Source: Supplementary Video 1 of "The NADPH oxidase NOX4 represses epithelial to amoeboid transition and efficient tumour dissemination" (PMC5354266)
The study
The authors ask what the NADPH oxidase NOX4, an enzyme that produces reactive oxygen species, does in the migration and invasion of human hepatocellular carcinoma (liver cancer) cells. They lower or raise NOX4 in cell lines and follow the cells on and in three-dimensional matrices.

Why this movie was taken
It is the control of a set of three. It shows PLC/PRF/5 human liver cancer cells stably transfected with a control shRNA (label in the frame: PLC/PRF/5 shControl); the two companion movies show the same line with NOX4 silenced by two different shRNAs. Cells were seeded on top of a thick layer of collagen I/Matrigel and filmed by time-lapse video microscopy with a 10x objective. It is a single greyscale panel with no fluorescent marker described. The frame interval, total duration and scale are not given, and many frames in the file are repeats. Individual cells in such movies were tracked by hand for speed, distance and directionality.

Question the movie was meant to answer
How do control cells behave and move on a soft matrix, as a reference for the NOX4-silenced cells?

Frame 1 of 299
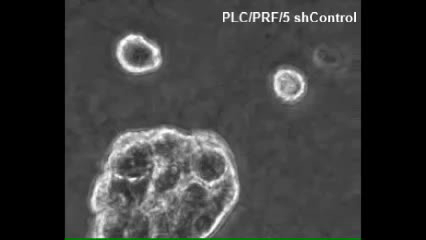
These PLC/PRF/5 cells, an epithelial-type liver cancer line, are poised between staying together and moving out over a soft bed of collagen I and Matrigel. Two systems set that balance: cadherin junctions and cortical actin hold neighbours together, while integrin adhesions, actin protrusion and myosin contraction let a cell grip the matrix and pull itself along. NOX4 makes reactive oxygen species, mainly hydrogen peroxide, which in other cells can modify phosphatases and Rho-family signalling and so could shift this balance. The control shRNA should leave NOX4 at its normal level, so the movie gives the baseline of movement and cohesion.

At the start, most of the cells in view belong to a compact island. Its members abut closely, and its smooth, continuous outer edge suggests that cortical tension and cell–cell adhesion outweigh spreading; no cell is reaching out from it. The dark rounded areas inside are probably nuclei or individual cell bodies. Two lone cells are rounded, with bright phase rims that fit thick, poorly spread cells; one has a small bulge on one side, perhaps a bleb or an early protrusion. A fainter body near the other may be a cell at another depth or a remnant. A single frame cannot show whether any of them is migrating.

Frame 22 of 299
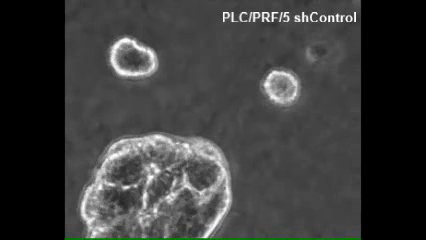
The island's cells are shifting against one another while staying bound into a single group. The rounded dark body near its outer flank becomes more angular, and bright lines around it and its neighbours sharpen into a junction-like Y. This fits neighbours pressing together as cadherin adhesion and actomyosin tension adjust their contacts, although a small focus change could also sharpen these lines. Because the lines meet at shared corners, the dark areas now look more like whole cell bodies than nuclei. The outer edge stays smooth and no cell leaves, so the movement inside is rearrangement, not dispersal.

The island and both lone cells shift the same way by broadly similar amounts, so most of that displacement is probably stage or gel drift, not migration. One lone cell does change shape: its side bulge broadens and the shallow dent beside it deepens, probably through local cortical contraction and protrusion without firm spreading. The other stays nearly round.

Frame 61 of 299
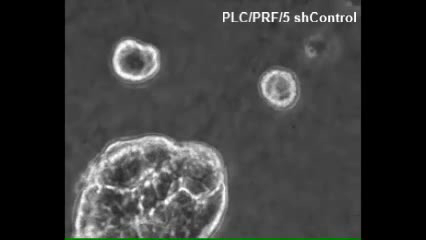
The island's cells keep remodelling their contacts while the group stays whole. The long central contact breaks into shorter bright segments, while the left and right seams persist and now meet the island's margin more clearly; new junctions, tilting contacts or focus could each contribute. A rounded dark compartment becomes distinct beneath the upper edge, where the outline bulges, perhaps a cell shifting within the thick cluster. Actomyosin pulling on cadherin contacts would explain slow shuffling without loss of cohesion.

The lower left flank straightens and extends outward more than the opposite edge moves, and a thin, irregular fringe appears just above it late in the interval. Drift alone would not do this, so these border cells are probably beginning to spread or protrude locally, but none detaches.

The dented lone cell becomes more compact as its bulge shortens, and it ends slightly displaced against the drift of its neighbours. An internal crescent now marks off the bulge, so a two-cell doublet is also possible. The other stays round.

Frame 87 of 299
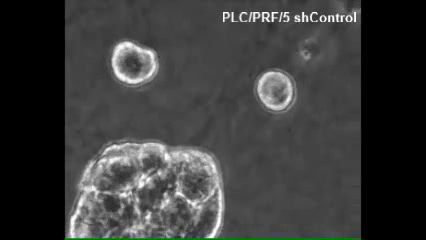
The island's cells are becoming more sharply partitioned, while the cohesive group still releases none. Beneath the right shoulder, the zigzag seam gains a steep inner arm and deepens into a cup around one rounded cell, with a stem below it like a three-cell corner. The small compartment at the upper edge becomes a distinct lobe, and the notch beside it sharpens. Most of this reshaping appears midway and then persists, so it is unlikely to be flicker. Actomyosin tension at cadherin contacts probably rounds and repositions these cells, although tilting within the thick cluster could also expose their borders.

The irregular fringe on the left flank lasts through much of the interval, then merges into a smoother margin. This weakens my reading of the onset of spreading: it was probably a short-lived protrusion that found little grip.

Both lone cells mostly follow the shared drift and remain unspread. The dented one loses its internal crescent, which makes a doublet less convincing but does not exclude it.

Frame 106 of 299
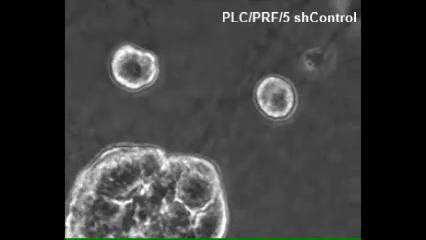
The island's cells are rounding up and tightening their contacts inside while its left border moves outward as a cohesive edge. The cell beneath the right shoulder becomes almost fully outlined, and the cup below it sharpens into a three-cell corner. Toward the centre, scattered bright segments join into a bent seam. Cortical actomyosin tension balanced against cadherin adhesion would produce this, although early mitotic rounding of the enclosed cell or a focus change could contribute. The small compartment under the upper edge shows a clear ring midway, then blurs as the lobe above it flattens.

On the left flank, the step fills in and the margin bulges outward, against the direction expected from the shared drift. This suggests that border cells do gain some hold or are pushed out from within, so my reading of a failed protrusion was too strong. No cell leaves.

The dented lone cell's bulge is again marked off by an internal line, which reopens the doublet possibility. The other stays round, and neither spreads.

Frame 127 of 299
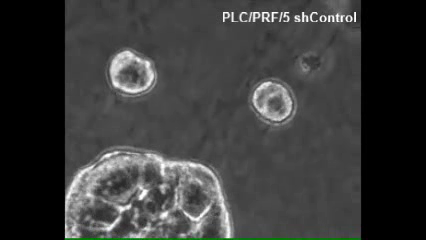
The island's cells are redrawing their shared borders while the group broadens as one sheet-like body. On the left, a dark cell body becomes distinct beneath the bent seam, and a bright border then grows around its lower side, leaving an elongated, angular compartment. Meanwhile the upper notch continues inward as a straight contact as its outer step flattens, as though two border cells were closing the cleft between them. Cadherin adhesion drawing contacts together against cortical tension would produce this, though cells tilting or shifting in depth could also reveal borders. At the inner end of the bent seam the scattered bright segments condense into one compact, refractile rod. It could be a small bile-canaliculus-like lumen, since such lumens look bright in phase contrast in other liver cells (PMC4867683), or trapped refractile debris.

The cell beneath the right shoulder goes from nearly round to angular, its cup sharpening to a V, without dividing, so my suggestion of mitotic rounding weakens. The lower right flank creeps outward against the final drift, probably by collective spreading or pressure from within. No cell leaves.

The dented lone body's notch grows shallower, but a line still runs inward from it, so two cells remain possible. The rounder body keeps its slightly oval outline while a bright line inside it begins to mark off a crescent-shaped compartment, the first sign that it too may hold two cells.

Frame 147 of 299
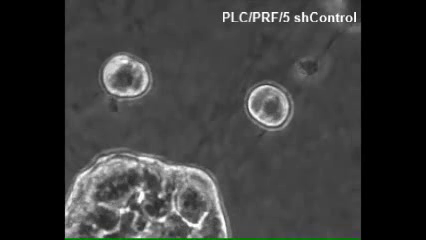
The border cells close the cleft at the island's upper edge, so two lobes now share a nearly continuous margin. The bright contact running inward from the notch first curls, then rapidly gives way to a diffuse, granular zone as the outer step flattens. This supports my earlier guess of closure: cadherin contacts probably pull the flanks flush while actomyosin tension evens the outer edge. One cell sliding over its neighbour could also hide the contact; cell fusion need not be involved.

Deeper inside, the left compartment's newly drawn border breaks up and its cell body becomes rounder, so that outline was transient. The cell beneath the right shoulder keeps its V-shaped lower contact, while a paired line sharpens along its inner side, suggesting a contact that is more upright or better in focus.

The dented lone body loses most of its bulge from the outline, but a bright line inside now cuts off a crescent-shaped strip where the bulge was, so two cells pressed together fit at least as well as one. A small dark tag also appears at its side facing the island, perhaps a thin protrusion into the gel or a pulled strand of matrix. The rounder body's crescent compartment becomes clear. It keeps its shape but has widened by more than a third since the start without flattening out, as growing cells would. Both mostly follow the drift, and no cell leaves the island.

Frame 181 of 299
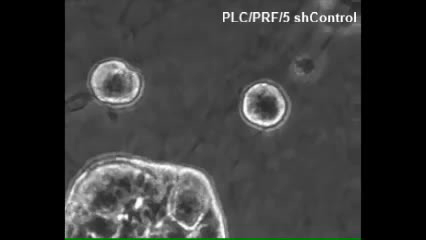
The rounder lone body abruptly rounds up late in the interval. Its two compartments and the partition between them persist until then; the partition vanishes within one step, the outline becomes nearly circular and one broad, much darker centre replaces the compartments. Mitotic rounding of a cell, or of one cell in a doublet, would produce such a sudden change; one cell turning over the other could also hide the partition. No chromosomes can be seen.

In the dented body, the cleft reopens and stays, which fits two joined cells. The dark tag beneath it persists, and a second, loop-shaped dark process appears on the flank away from the rounder body. These could be thin protrusions into the gel or folds of matrix the cells have pulled on. The body moves sideways and toward the island more than the other lone body does, mostly late. Gel texture on its far side also moves toward the island, so the matrix probably carries much of this, though slow creeping is not excluded.

The island's border cells complete their upper edge, replacing the last step with one taut contour, as cadherin adhesion under actomyosin tension would, or as one border cell sliding over the next might. The V-bordered cell holds its contacts while seams farther left blur. No cell leaves.

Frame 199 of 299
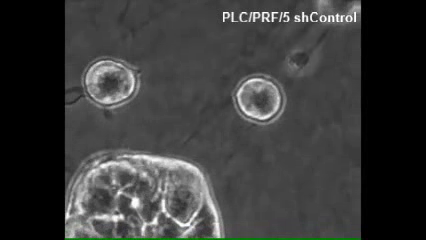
The rounder lone body probably divides. It stays round and dark-centred at first, then a straight partition cuts it into two similar compartments, with a notch in the outline at each end, and the whole re-rounds into one smooth body. Mitotic rounding followed by a cleavage furrow would give this order, and adhesive daughters would then press together instead of separating. A turning doublet could show the same partition, and without a nuclear label the two cannot be told apart for certain.

The island's cells regain sharply drawn contacts on the left while staying bound together. Short radial lines gather beneath the upper left edge, then quickly sharpen at the end into a branched seam with several angular compartments around it. Cadherin contacts under actomyosin tension would meet at such corners, or the contacts may simply have tilted back into focus. An inner arc also separates more clearly from the outer margin, perhaps where one cell overlies another. The V-bordered cell keeps its contacts, and no cell leaves.

The dented body closes its cleft and becomes a smooth oval with a small dark tag at the old notch. It lags the shared drift and ends slightly nearer the island, as does the gel on its far side, so uneven gel movement is the likelier carrier.

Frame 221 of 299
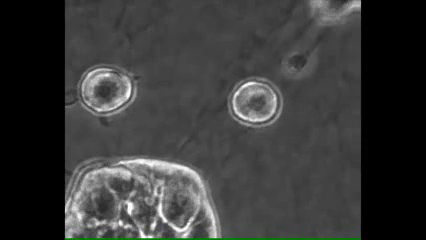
The island's left-hand cells are trading one set of contacts for another while staying bound together. The branched seam loses its upper arms early and several small angular compartments give way to a larger, rounder dark body; late on, a new curved border separates this body from the one above it. Cadherin junctions remodelled by actomyosin tension would do this, though cells tilting in the thick cluster could too. Beside the V-bordered cell, the paired inner line briefly lengthens into a hook, then shortens, while its V rounds slightly. The right lobe's upper margin now tapers over the left, perhaps one border cell overlapping another. No cell leaves.

The dented body moves with the island's upper edge and nearby gel, keeping its gap. That favours uneven gel movement, so slow creeping becomes less likely. The rounder body shows an internal crescent midway, as two compacted daughters might, but no new furrow. Another cell cluster at the far corner comes into better view, partly because the title that covered it disappears, so its own advance cannot be judged here. A straight dark line in the gel runs from it to the small dark body near the rounder one. Contracting clusters can densify collagen into such tethers (PMC11244807), but a cell process would look similar.

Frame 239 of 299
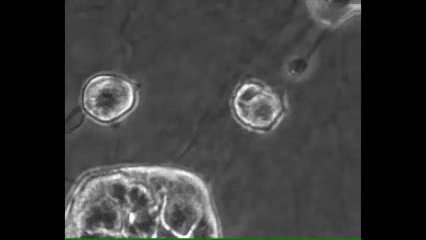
The rounder lone body now looks much more like two cells held together. An internal ring appears early and resolves into a round compartment with a dark centre, clasped by a crescent-shaped one containing smaller dark areas. The arrangement persists, then reorients rapidly at the end as the smaller compartment shifts to the upper side and the outline becomes angular. Two adhering cells turning under cortical tension would explain this, and they could be the daughters of the division suspected earlier. One cell partly engulfing the other, or a large vacuole, remains possible. This curved clasp differs from the earlier straight, notched partition, so it need not be the same event.

In the island, a second dark, rounded compartment emerges beside the one below the upper left edge, and a bright arc caps it. The loop beside the V-bordered cell opens and dissolves, leaving a single contact. Neighbours are probably sliding and tilting as cadherin contacts remodel, and no cell leaves.

The dented body mostly follows the drift, which is smaller on the opposite side of the field, as uneven gel movement would predict.

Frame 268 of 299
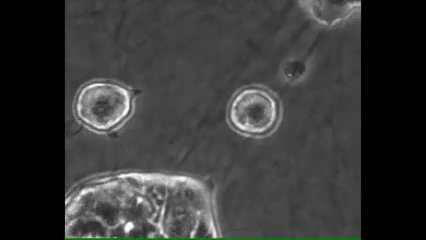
The island's cells are exchanging contacts and pressing outward on one side while still moving as one body. The two dark compartments beneath the upper left edge quickly come to share one angular outline. That outline dissolves midway, leaving a rounder dark body that is cut off late from the one below by a new curved border. Neighbours sliding over one another as actomyosin tension remodels cadherin contacts would produce this, or cells turning in and out of focus. Small round profiles beside the V-bordered cell's inner seam become clearer and could be vacuoles or slivers of tilted cells. The right shoulder sharpens and its flank holds position against the drift, so border cells there are probably still spreading collectively. No cell leaves.

The rounder lone body soon loses its partition and settles into a smooth sphere around one dark centre, as two compacted cells would. The dented body widens a little. The dark tag at its old notch lengthens, while the process on its outer flank swells to a dark blade and then shortens or passes out of view. Such changes suit short, unstable protrusions, though clinging matrix could look the same. They bring no broad spreading or migration distinguishable from the uneven drift.

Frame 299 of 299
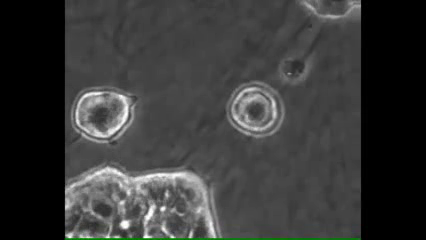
The island's border cells abruptly break their taut upper contour and push out a new lobe, but none leaves. A small ragged fringe first appears just outside the still intact edge. In the next step a bright cap and a notch form there together; the cap breaks up, and the margin beneath it then rises steadily into a peak as the fringe clears. A bleb or local protrusion that later rounds into a cohesive bulge would explain this, as would a cell squeezed outward by actomyosin tension. The fringe might be shed membrane or a first small bleb. The notch lies near the tapered end of the right lobe's margin, about half a lone body's width from where the old cleft closed. It may be the same border shifted by sliding cells, so it does not prove that the old closure simply reopened. Beneath it, the long inner contact breaks into short segments and new rounded compartments form, so the margin and interior probably remodel together.

As the edge breaks, the dented body shifts toward the island more than the rounder one does, and gel on its far side shifts with it, so the matrix probably carries it. The lobe's rise then closes most of the remaining distance, and their gap halves over the interval. The rounder body gains a concentric inner ring without dividing. The corner cluster smooths its edge and recedes. This control field shows active rearrangement with little dispersal.

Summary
PLC/PRF/5 liver cancer cells rest on a soft collagen/Matrigel layer, where cell–cell adhesion and cortical tension compete with matrix grip. None of these molecules is labelled, so their roles here are inferred. No time scale is given, so I use frame numbers; the 299 frames hold about 100 distinct images.

At frame 1 a compact island and two rounded, unspread bodies are present. By frame 87 the island has sharper internal borders and a notched upper edge. The notch is nearly flat by frame 147, and the margin is one taut contour by 181, tapering over the left lobe by 221. From 275 to 299 a fringe, then a notch and a peaked lobe, break it. Contacts inside have repeatedly appeared, blurred and re-formed; some of those changes may be tilt or focus. No cell leaves the visible part of the island.

The lone bodies share a sideways drift and stay rounded, but both roughly double in outlined area. The rounder one rounds up (181), shows a notched partition (191) and re-rounds (199), a probable division. The dented one ends at about a third of its original gap from the island, and about half of that narrowing comes after frame 268, when the island's new lobe also rises toward it. It carries thin dark tags and a process from about frame 142 on, without broad spreading.

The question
The movie answers this partly. In this field, control cells stay cohesive and remodel their contacts and margin (frames 87, 147, 221 and 299), with no visible dispersal and no firm spreading by the lone bodies. Migration is harder to judge: drift explains much of the displacement and differs across the field. Gel texture on the far side of the dented body moves toward the island with it, so matrix movement, body growth and the late lobe explain most of its approach, and creeping need not be invoked. Speed, distance and directionality need drift-corrected tracks plus a scale and frame interval. The island also extends out of view, so escape elsewhere is possible. One control field shows nothing about what NOX4 does; that needs many fields of control and silenced cells compared.

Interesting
First, the lone bodies grow: between frames 1 and 299 the rounder one widens by roughly 40% and the dented one by roughly a quarter to a third, while the distance between them stays the same, so this is not a change of scale. Focus or flattening may contribute. Both show internal partitions, and the rounder one's sudden rounding and notched partition (181 to 191) make division likely, with daughters staying pressed together. A turning doublet, a vacuole or an early hollow cyst would also fit parts of this. Nuclear and membrane labels with confocal stacks would distinguish these.

Second, thin dark lines appear in the matrix, including between the small dark body and the corner cluster (106 to 299). In other work contracting cells and clusters densify and align collagen into tethers between them (PMC11244807), and the uneven gel movement would fit that. I am moderately unsure, since they could be tracks, processes or gel creases. Collagen reflection imaging, embedded beads and myosin inhibition would test this.

Third, the island's margin changes from notched to taut to lobed. The shape change is clear; tension buildup and release is a guess, and one border cell sliding over another is an alternative. Actin and myosin reporters with laser cuts at the edge could test it.

